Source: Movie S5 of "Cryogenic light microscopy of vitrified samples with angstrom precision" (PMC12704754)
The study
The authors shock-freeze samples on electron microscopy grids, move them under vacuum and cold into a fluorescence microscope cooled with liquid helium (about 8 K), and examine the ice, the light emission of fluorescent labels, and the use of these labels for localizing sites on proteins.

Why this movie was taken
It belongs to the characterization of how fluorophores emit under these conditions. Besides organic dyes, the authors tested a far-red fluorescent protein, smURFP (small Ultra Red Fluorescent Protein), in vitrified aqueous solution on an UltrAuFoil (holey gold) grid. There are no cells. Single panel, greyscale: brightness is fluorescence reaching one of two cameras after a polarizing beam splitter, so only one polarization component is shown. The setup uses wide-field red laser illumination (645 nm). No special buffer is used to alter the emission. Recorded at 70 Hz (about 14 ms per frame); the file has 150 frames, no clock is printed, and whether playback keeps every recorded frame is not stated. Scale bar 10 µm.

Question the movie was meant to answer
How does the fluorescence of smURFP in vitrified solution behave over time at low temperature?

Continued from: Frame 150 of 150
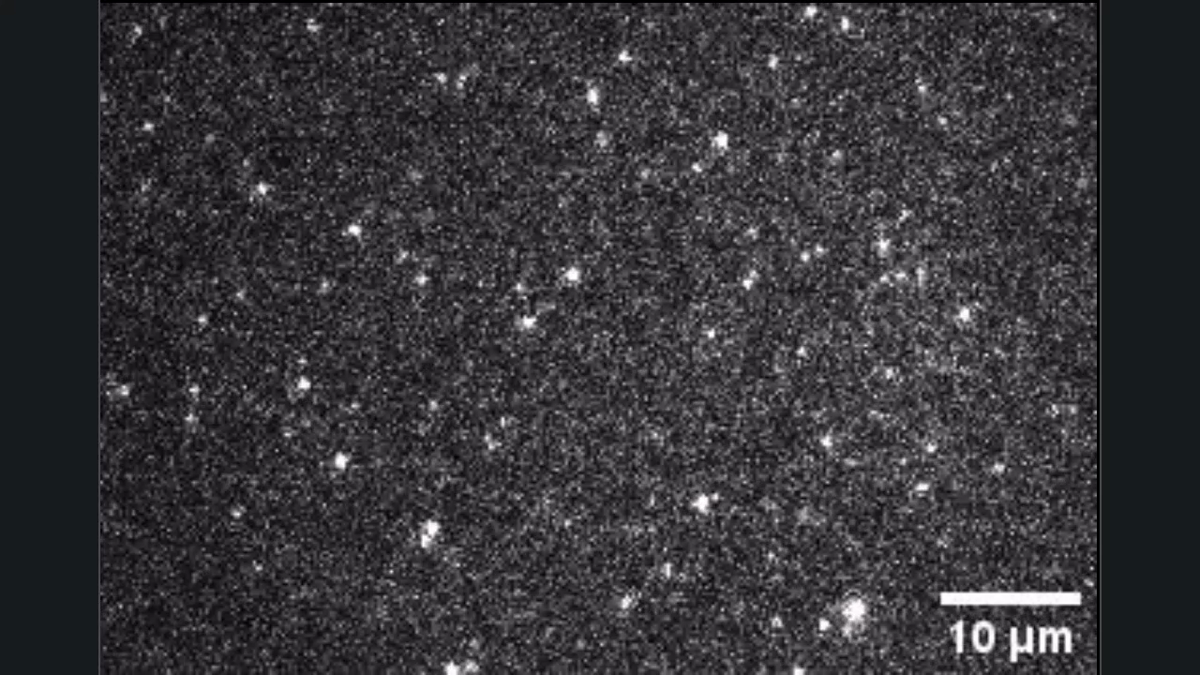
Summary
SmURFP is a dimeric far-red protein whose covalently bound biliverdins absorb the 645 nm laser. Glassy ice holds the emitters still: many sites keep their places from frame 1 to 150, about 2.1 s if no frames were dropped. Most leave their bright state for a dark one and return, typically about 20 switches per site. An early emitter was lit at frames 3 and 6, dark at 9 and 13, and back by 16 (0.2 s). Around frames 30 to 35 neighbours switched out of step within single exposures, and across the field sites switch independently, so the laser was not the cause. Dark visits range from one exposure (about 40% of them) to many: the site beside the scale bar was dark or faint from 9 to 22 and for one exposure at 67, and the central-right spot was dark from 85 to 110 (0.37 s), then returned. It was lost again at 145 and back by 147. About a tenth of the tracked sites never went fully dark. The number of lit sites did not fall, but one upper-right emitter lit from frame 19 stayed dark from 101 to the end. Charge separation, trapped conformations and spectral jumps could all explain the darkness.

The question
The movie answers clearly that smURFP fluorescence is intermittent near 8 K without a special buffer, and only partly how it behaves in detail. Reversible blinking is shown by frames 3 to 16, 63 to 65, 66 to 68, 85 to 111 and 145 to 148. In the paper's ATTO647N movie on the same foil type the sites are mostly dark, the 60 most active typically lit in about 15% of frames against about 80% here, though different laser power, density and display could contribute. Organic dyes near 4 K can stay on or off for seconds to minutes (PMC9142145), so this 2 s record may miss the longest states. Slow bleaching is not excluded, because proteins emerging from the dark can replace losses. The movie cannot identify the dark state, resolve switching faster than 14 ms, or show the effect of cooling. It also has no protein-free ice to exclude fluorescent contaminants.

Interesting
1. One site can make both short and longer dark visits: the bottom-centre emitter dipped for one exposure at 64, was lost or faint from 67 to 70, and flickered between neighbouring exposures at 75 to 81 and 102 to 106. It may have several dark states, or one with random return times. Moderately sure of the pattern, unsure of the cause. Test: long traces at several laser powers and temperatures, fitting the dwell times.

2. The site beside the scale bar went wholly dark in one step at 9 and at 67, fell only to about half at 29, 54 and 63, and was steadily bright from 69 on. A cluster whose members share one quenching trap could do this, as could one dominant emitter beside a weaker one. Low confidence. Test: dilute the sample, and measure photon antibunching and fluorescence lifetime.

3. Some emitters show intermediate levels. The dimer's two biliverdins may switch separately, or transfer energy so that one dark chromophore quenches both. Low confidence, since fast blinking looks alike, and biliverdin loading of smURFP varies from 20% to over 97% with preparation (PMC10338489), so many dimers may carry one. Test: compare both polarization cameras, and repeat with dimers of known loading.

4. Averaged over time, the foil's holes appear as a lattice about 4 µm apart, and emitters are rare in the hole centres: 2 of 114 sites lie within 0.9 µm of one, against about 13 expected by area. Most light therefore seems to come from proteins over or beside the gold, perhaps because ice is thin or absent in the holes, or because protein collects on the metal; gold could alter brightness and blinking. Confident of the pattern, unsure of the cause. Test: map ice thickness in the same holes by electron microscopy.

